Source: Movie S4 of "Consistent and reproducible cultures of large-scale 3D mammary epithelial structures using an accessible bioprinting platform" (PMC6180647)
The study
The authors use a modified low-cost 3D printer with a pulled glass microneedle to inject small groups of dissociated mammary epithelial cells at chosen positions inside already set hydrogels. They then follow the deposits in culture, varying cell number, spacing, cell type and gel.

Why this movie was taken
It is part of testing the printing method with another cell line and another matrix. The cells are MCF10A, an immortalised, non-tumorigenic human breast epithelial line, printed in Geltrex (growth factor-reduced Matrigel) with 500 µm between print locations. A companion movie shows MCF10A in rat tail collagen. This is a single grey-scale, transmitted-light view with no fluorescent marker, at 10x. Filming begins at day 2 after printing and lasts about 7 days; the printed clock runs from 2018-04-10 16:00 to 2018-04-17 18:09. The scale bar at lower right appears to be 100 µm (small label, hard to read). The number of cells per deposit is not stated for this movie.

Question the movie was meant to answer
How do printed MCF10A deposits, and the space between neighbouring deposits, change over a week in Geltrex?

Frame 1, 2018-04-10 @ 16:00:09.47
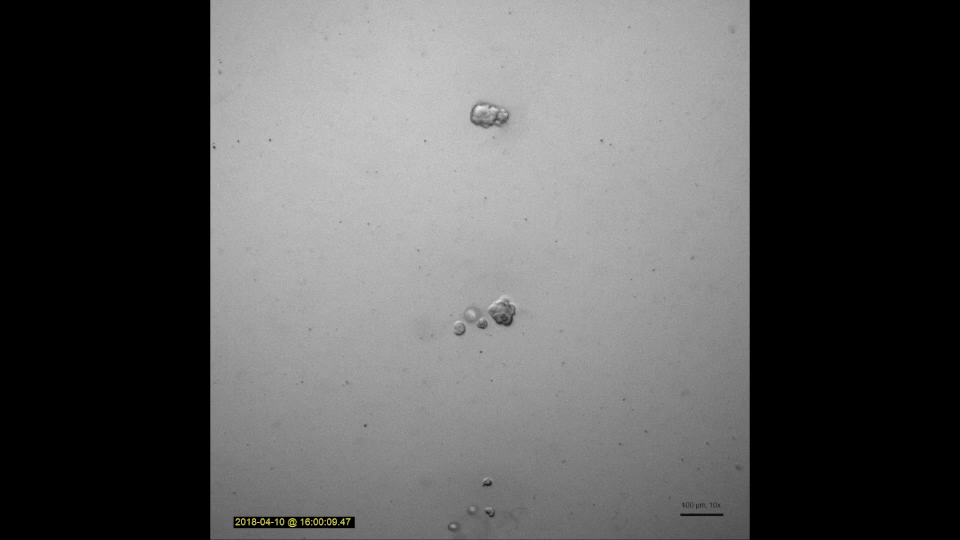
MCF10A cells are non-tumorigenic breast epithelial cells that join through E-cadherin junctions and grip laminin-rich matrix through integrins. In Geltrex, which is mostly laminin and collagen IV, other work shows that scattered single cells divide over days, under EGF and insulin, into polarised, growth-limited spherical acini. Printing starts them instead as crowded groups within reach of neighbouring groups. The experiment asks whether each deposit stays a separate acinus-like body or whether cells grow or migrate across the roughly 500 µm of gel and join them.

Two days after printing, the deposits are still separate and unequal. The upper one is a compact, lobed aggregate about 90 µm long, and its blurred cell borders suggest the cells already adhere tightly, although cells printed in contact would look partly similar. The middle deposit combines a knobbly cluster, whose bulging cells remain distinguishable, with a few rounded bodies beside it, probably single cells or very small groups, one out of focus and so at another depth. The lowest deposit holds only small, scattered, rounded cells, whose viability cannot be judged without a marker. No cell extends a clear protrusion, and the gel between deposits contains only small specks, so no cellular bridge is visible yet.

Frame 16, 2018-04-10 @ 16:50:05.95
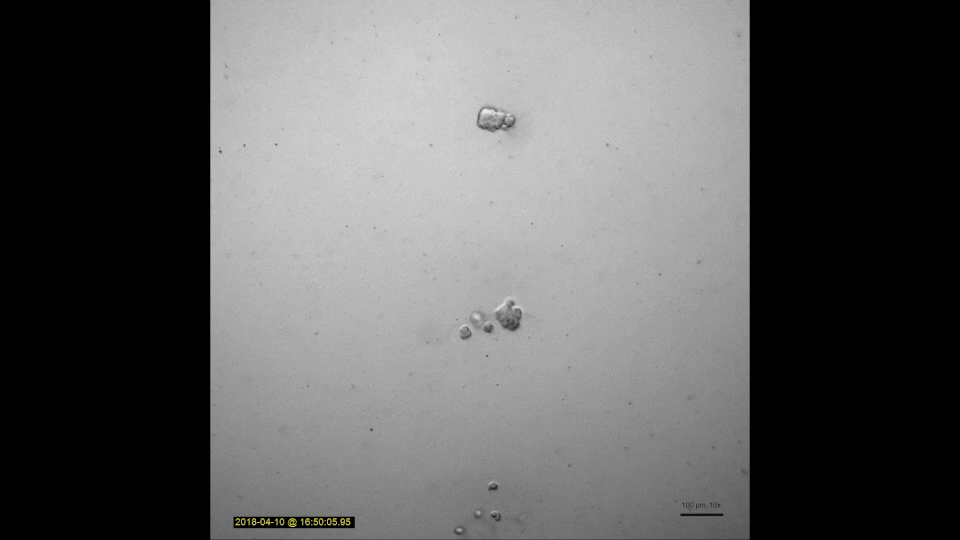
The MCF10A cells rearrange locally within their deposits over these 50 minutes but do not move toward their neighbours. The clusters shift together with the specks in the gel, so this is drift of the gel or stage rather than migration, and the spacing between deposits stays the same.

In the middle deposit, the knobbly cluster changes outline progressively: a rounded cell or lobe comes to protrude from its upper edge, and the cell borders lower down change pattern. Cells are probably shifting against one another as actomyosin tension and cadherin contacts remodel. Rounding before division, blebbing or a small focus change could also contribute, and no division is resolved. The outermost small body beside it becomes less circular, which suggests that it too is changing shape, though focus may exaggerate this.

The upper aggregate keeps its lobed form, consistent with stable adhesion. No cell spans the gel, and 50 minutes is short compared with the roughly day-long cycle typical of MCF10A, so little growth is expected yet.

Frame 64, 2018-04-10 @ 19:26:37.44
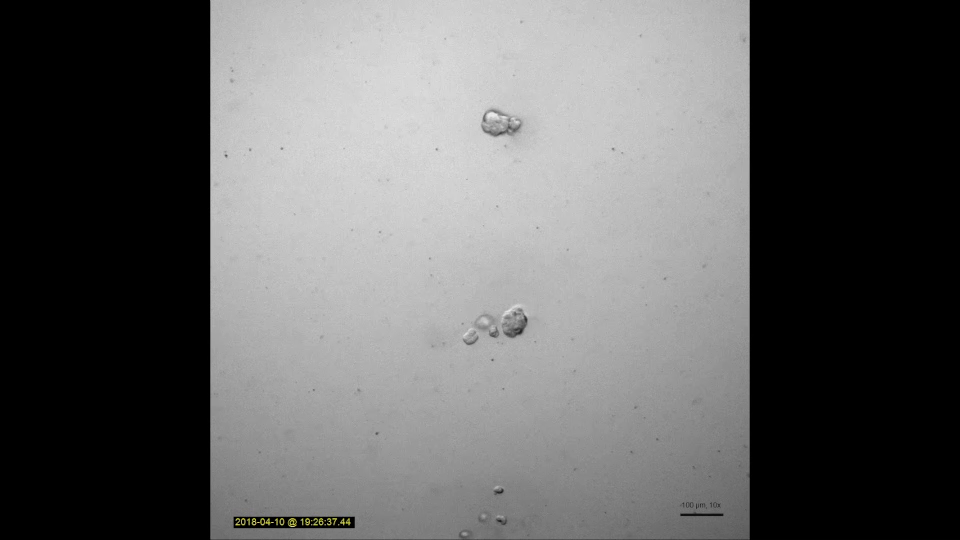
The MCF10A cells in the middle deposit compact into a rounder, more cohesive body. The lobe that stood out from the cluster's upper edge sinks into its contour over roughly the first 80 minutes, and the outline then keeps smoothing into an oval. Cadherin adhesion and cortical actomyosin tension probably draw the cells together and reduce the exposed surface, as in other epithelial aggregates. The lobe's persistence over tens of minutes argues against a short-lived bleb, though rounding for mitosis remains possible.

The outermost small body becomes smoother and rounder, then indented, and finally elongated with a line across it. This sequence fits division of one cell into two, but without a nuclear marker two cells already in contact could be rearranging. Its blurred neighbour also changes from upright to sideways elongation.

The upper aggregate reshapes its lobes while keeping its smaller end attached. Spacing between deposits holds once shared drift is discounted, and no cell enters the intervening gel, so remodelling remains local.

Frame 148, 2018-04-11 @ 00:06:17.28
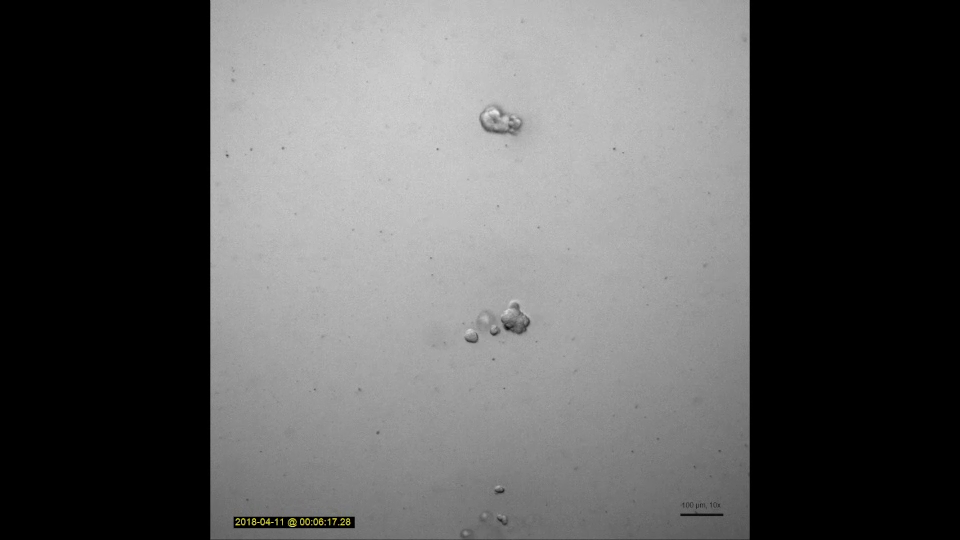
The middle MCF10A cluster loses the smooth oval it had reached, so its compaction was one phase of continuing remodelling rather than a lasting step; my earlier note made it sound more settled. Within about 50 minutes a rounded lobe emerges again from the upper edge, and it persists for nearly four hours while the sides and base become knobbly. That persistence is too long for a bleb and for most normal mitotic rounding. Probably cells keep changing places as cortical tension and cadherin adhesion shift, with one cell only partly held by its neighbours. Cell loss is possible, but no cell detaches.

The outermost small body becomes smooth and rounded and its dividing line fades. Two daughters could have pressed together, but the suspected division remains unconfirmed.

The upper aggregate develops a central dimple in its larger end. This probably reflects cells arranging around a depression; calling it a lumen would be premature without optical sections. No cell crosses the gel, and the deposits stay separate.

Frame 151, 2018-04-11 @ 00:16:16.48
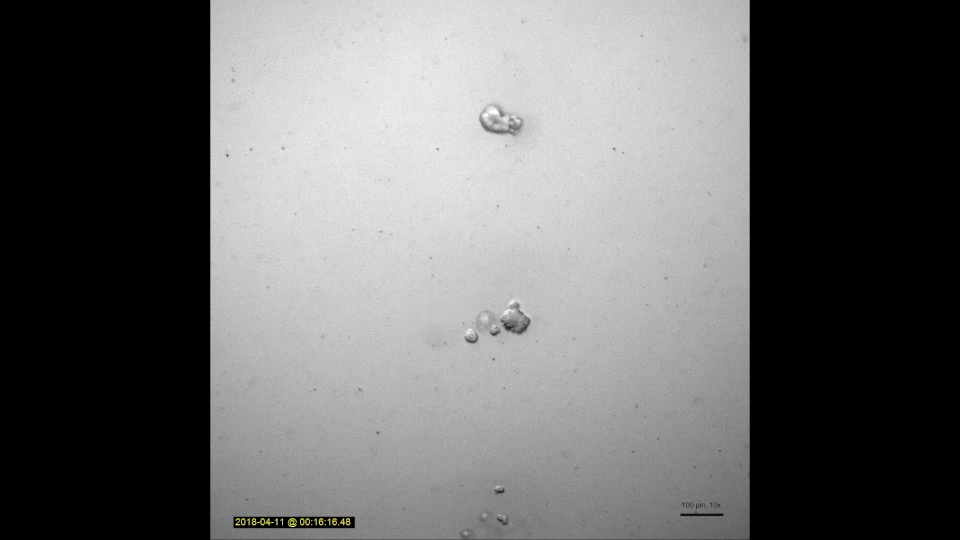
The MCF10A deposits barely change over these ten minutes, as expected for cells that have so far remodelled over tens of minutes to hours. The whole field, including cell-free gel, becomes brighter, so this is a change in illumination and not a cellular response.

In the middle cluster, the rounded upper lobe stays attached and now looks a little more distinct from the body, while the knobbly sides and base look slightly smoother. This fits cells still tugging on one another through their junctions with one cell only partly held, but the lighting change makes such small differences uncertain.

The central dimple in the upper aggregate's larger end is less distinct. That weakens any reading of it as a lumen, since a stable cavity should not fade so quickly, although altered contrast could also hide it. The gel specks keep their positions and no cell enters the space between deposits.

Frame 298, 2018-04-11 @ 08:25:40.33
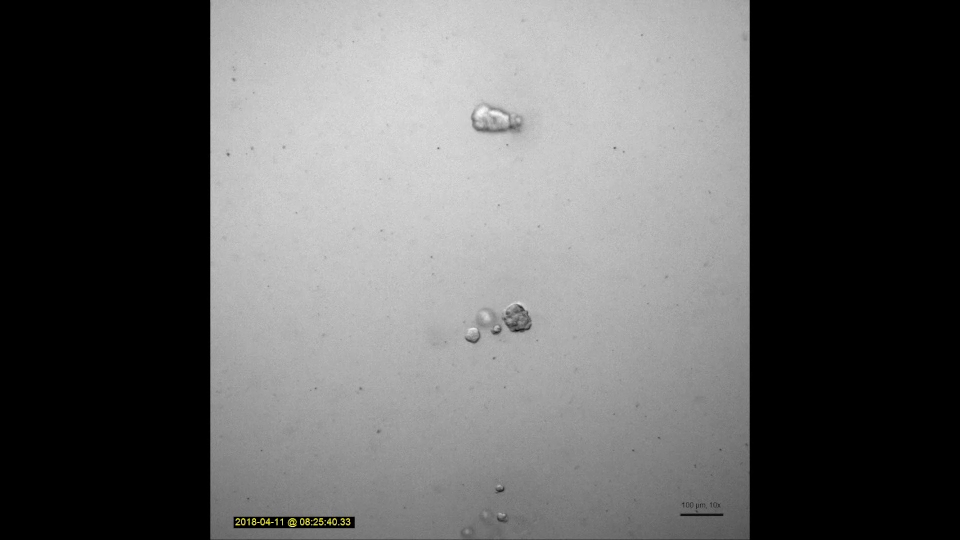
The MCF10A cells of the upper aggregate move collectively within it. The notch between its larger and smaller ends fills within about three hours, and the larger end then advances roughly 20 µm into the gel while the smaller end stays in place. This exceeds the slight shared drift, so it is real extension. The aggregate's projected area also rises by about a quarter, so net growth or flattening contributes, although height is not visible and slight defocus may exaggerate the rise. Cells probably also slide past one another and pull on laminin through integrins while cadherins keep them joined. The front is blunt and points sideways, not toward the middle deposit, so it does not begin a bridge.

The middle cluster keeps its upper lobe until about 05:46, then takes it in over the next hour or two and rounds up, with cell borders still distinct. Some ten hours of protrusion makes mitotic rounding very unlikely and supports a loosely held cell or cells being reincorporated. The outermost small body looks slightly larger, but without resolved division. The gel between deposits remains empty of cells.

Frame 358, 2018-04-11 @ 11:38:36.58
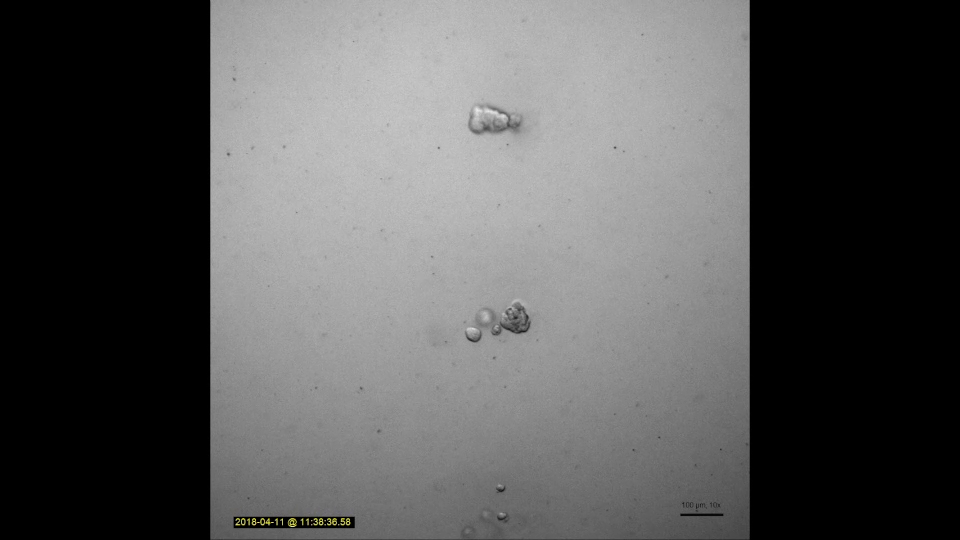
The middle MCF10A cluster keeps remodelling. Its rounded outline becomes angular as the side facing the small neighbouring bodies bulges by about 10:05, and a lobe rises again at the top by about 11:15. The reincorporation I described last time was therefore temporary. The internal cell borders also change arrangement, so cells are probably exchanging positions as junctional tension and matrix grip shift. MCF10A acini rotate in other work, but these frames cannot separate rotation from local shuffling. The bulge narrows the gap to the nearest small body, though contact is not clear and could be overlap in depth.

In the upper aggregate, the larger end broadens into a blunt, lobed front and advances only several micrometres, more slowly than before. The smaller end stays put and its boundary becomes clearer again, which fits cells spreading at one end while adhesion holds the group together.

The outermost small body becomes a smooth oval without visible division. The gel between deposits remains free of cells.

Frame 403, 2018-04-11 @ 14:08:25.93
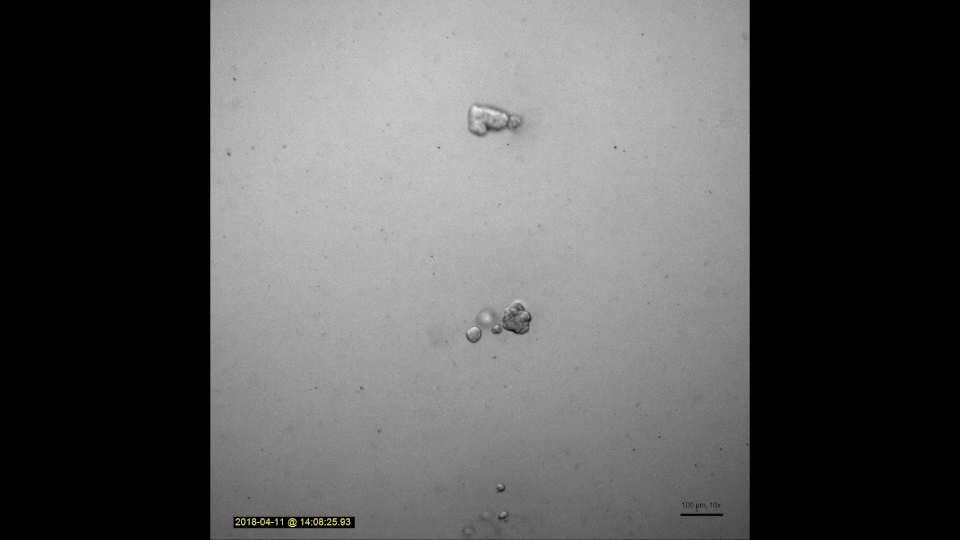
The upper MCF10A aggregate reshapes its advancing end while staying joined. The near-side corner of that end swells into a blunt lobe, with a notch deepening behind it from about 12:58, making the aggregate boot-shaped. The end gains only a few micrometres, and the smaller end stays anchored. Cells are probably redirecting their traction on laminin while cadherins hold the group together, though a cell being squeezed outward by its neighbours could look the same. The lobe now points toward the middle deposit, unlike the earlier sideways advance, but hundreds of micrometres of empty gel remain, so direction alone does not show attraction.

The middle cluster becomes roughly triangular by 12:28, then rounds into distinct knobs with a new indentation on its far side. Its bulge toward the small bodies pulls back slightly, so the narrowed gap was temporary. The upper lobe persists, consistent with continued shuffling of adherent cells. The outermost small body turns briefly angular, then rounder, without visible division.

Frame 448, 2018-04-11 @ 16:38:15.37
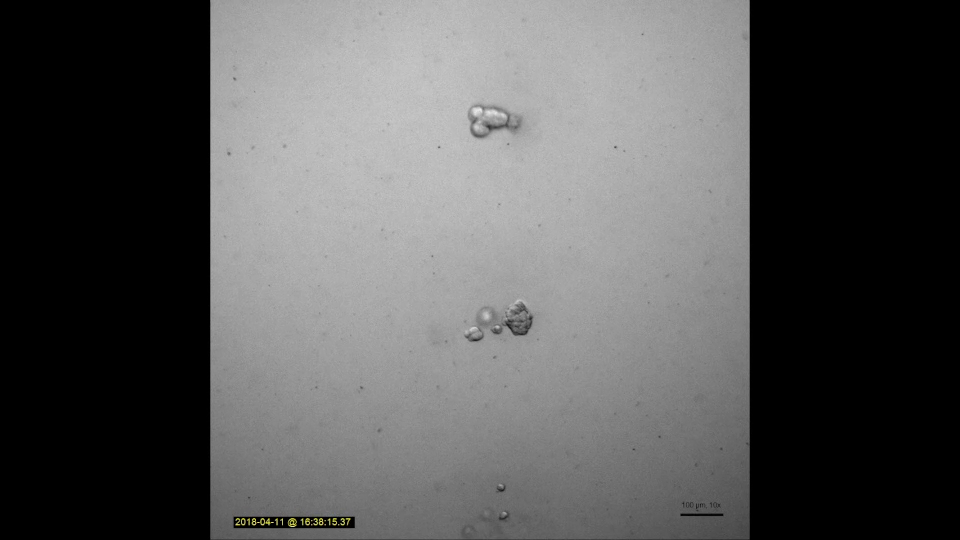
The advancing end of the upper MCF10A aggregate divides into two rounded lobes that stay attached to the body. The blunt lobe has rounded by about 15:18, and by 15:48 a cleft separates it from a second lobe beside it. The end gains almost no length, so cells are probably drawing into local groups as cortical tension rounds their free surfaces. Each lobe is about 35–40 µm wide, large for a single mitotic cell, so this looks like regrouping, though division inside a lobe cannot be excluded. The smaller end blurs, probably by shifting in depth.

The outermost small body gains an internal line, widens, and splits into two or three lobes by 16:38. At about 35 µm across while round, it is probably already several cells, which weakens my earlier one-cell-into-two reading; rearrangement and division both remain possible.

The middle cluster fills its far-side indentation, then lengthens into an oval. The gel between deposits stays empty.

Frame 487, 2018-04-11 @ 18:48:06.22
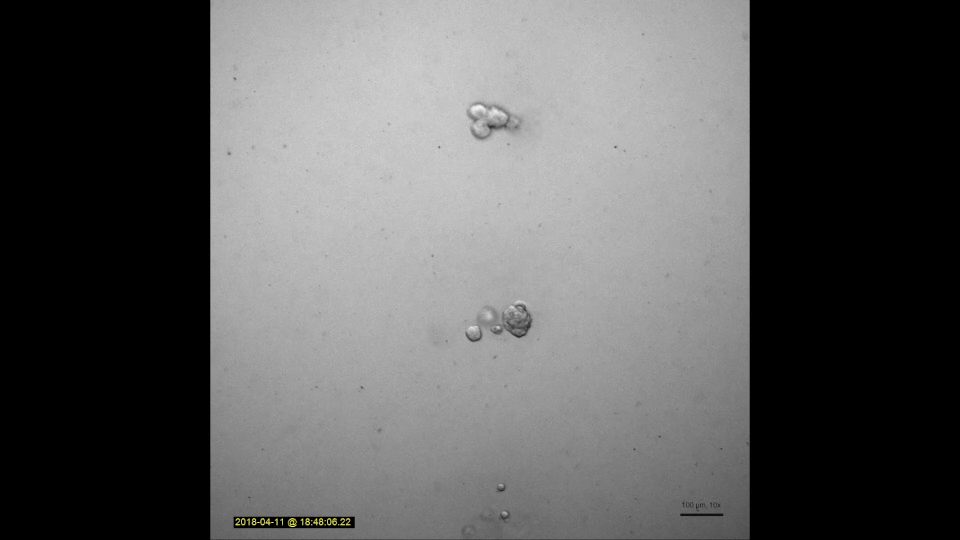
The upper MCF10A aggregate keeps its two new lobes and draws the cells behind them into a third, so the lobing lasts more than two hours instead of being absorbed. Its main body shortens and rounds while a cleft deepens between it and the lobe beside it, yet the overall length barely changes. Cells are probably regrouping, with cortical tension rounding each group while cadherins hold the groups together; growth may contribute, but no division is resolved.

The outermost small body gradually loses its lobes, the last notch smoothing out by about 18:00, and then stays compact. Adherent cells re-compacting explains this better than separation after division, though an earlier division remains possible.

The middle cluster raises its upper lobe again by 16:58, then settles it into a cap as the whole body rounds by 18:48. Its near side edges a few micrometres toward the smallest neighbour, but contact is unproven. The rounded cells of the lowest deposit hardly move, and no cell crosses between deposits.

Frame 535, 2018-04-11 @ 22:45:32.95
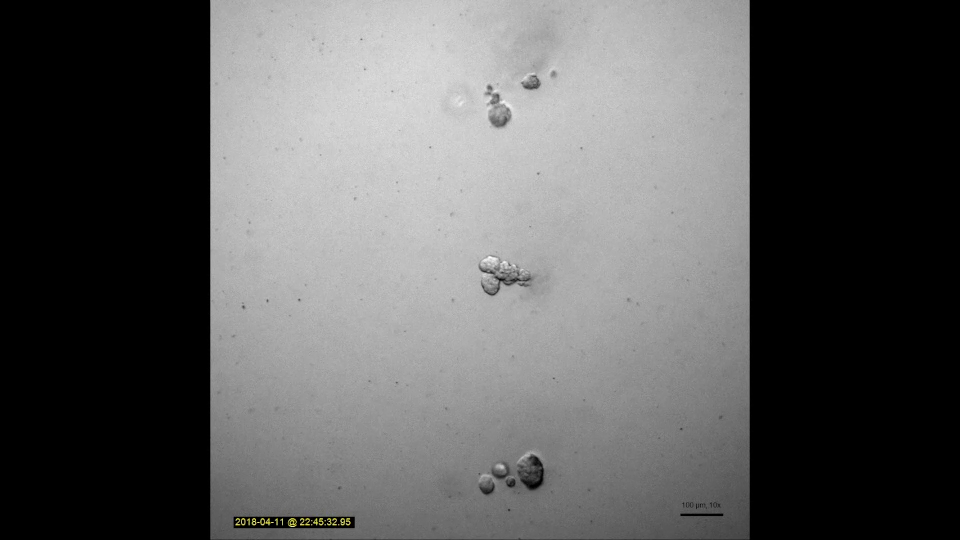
The MCF10A deposits keep remodelling locally and have grown. The field was re-aimed and refocused by 19:01: the three-lobed aggregate now lies mid-field, the oval cluster with its small neighbours lies below, the scattered single cells are out of view, and another deposit appears above. The aggregate and cluster remain about 460 µm apart, so neither migrated. Now that the aggregate is as sharp as on day 2, its projected area is about half again as large as then, which points to net growth, probably through division, beneath the reshaping.

The sharper focus shows many small cells in the aggregate's body and tail, and a knobbly surface on its lobes. This supports multicellular regrouping; the smooth third lobe I described was probably partly defocus. From about 20:46 the lobe facing the cluster narrows and lengthens slightly, while its cleft deepens, consistent with cortical tension and traction on laminin.

The cluster starts with a shoulder toward its small neighbours and a crease. The shoulder is gone by 20:46 and the crease fades by 21:31, leaving a smoother oval, probably through renewed compaction. A narrow gap remains beside the smallest body. The new deposit's detached group reshapes slightly, and no cell bridges the gel.

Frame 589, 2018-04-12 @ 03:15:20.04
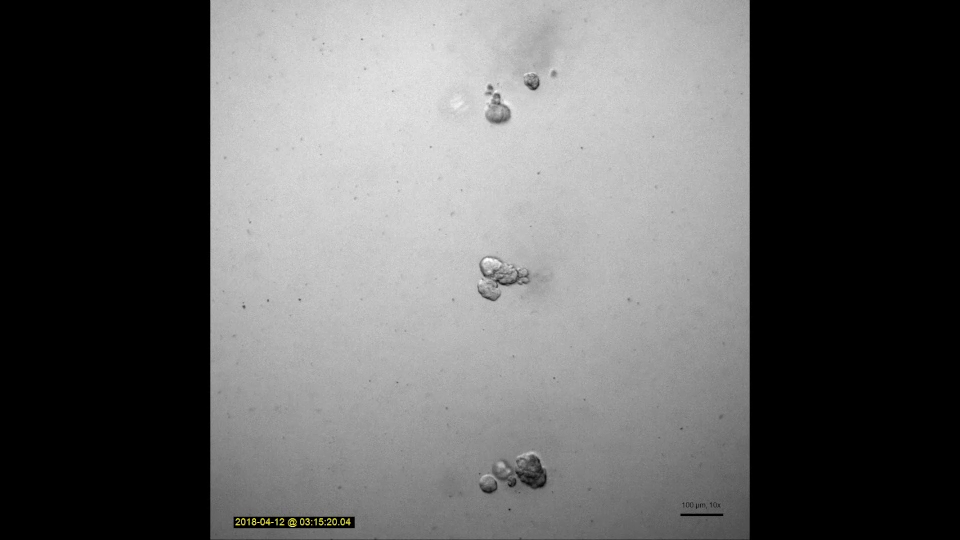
The cells of the mid-field MCF10A aggregate regroup into two units. The lobe facing the lower cluster shifts about 10 µm outward while its cleft deepens, leaving only a narrow apparent attachment by 03:15. The other lobe blends into the body as the crease between them fades. Probably cadherin contacts are being strengthened within each group and lost between them, while traction on laminin pulls the lobe out. It moves as a rounded group without a visible leading protrusion, and hundreds of micrometres of gel remain empty.

The lower cluster loses its smooth oval by 00:15, becoming broad and knobbly with a lobe at its base that persists for three hours, so its compaction was again temporary. Its blurred neighbour stretches toward the smallest body at about 01:45, then rounds up. The gaps among them narrow, but contact could be overlap in depth.

In the upper deposit, the detached group rounds up and the larger body becomes creased and two-lobed, through rearrangement or division.

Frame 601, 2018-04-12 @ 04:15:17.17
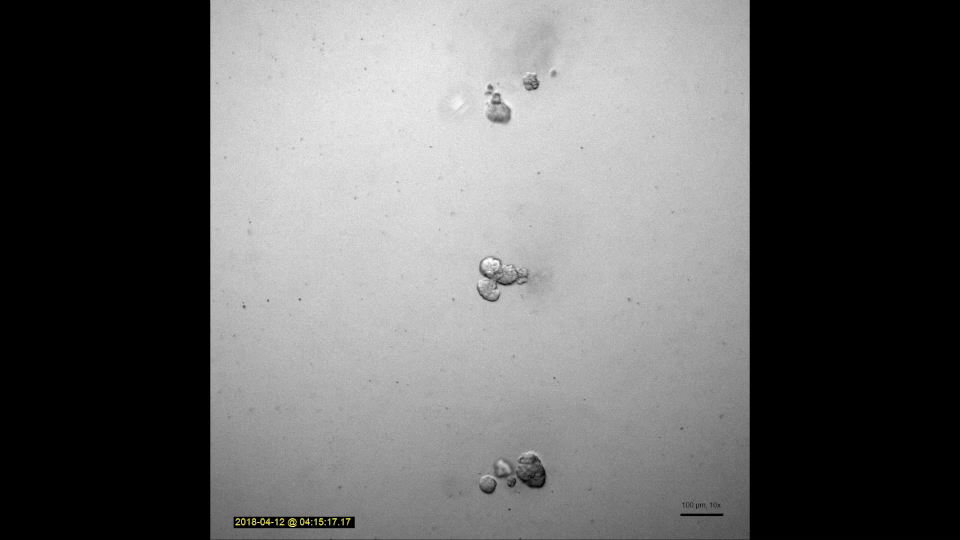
The mid-field MCF10A aggregate returns to three groups within the hour, so the blending of its upper lobe with the body that I described last time was temporary. That lobe rounds up and its border with the body sharpens again by about 04:00. The lobe facing the lower cluster becomes bean-shaped, indented on the side near the body, but advances no further. Cortical tension probably rounds each group while the remaining contacts keep them together.

The lower cluster does the opposite: its basal lobe sinks into the outline by about 03:45, and the body settles into a smoother oval with cell borders still visible. This repeats its earlier compactions and fits cells being drawn back in by cadherin adhesion. Its blurred neighbour turns from rounded to angular, though it remains out of focus.

In the upper deposit, the detached group becomes knobbly, showing several cells or lobes, while the larger body's crease fades. That makes rearrangement the simpler reading of its two lobes, without excluding division. No cells enter the gel between deposits.

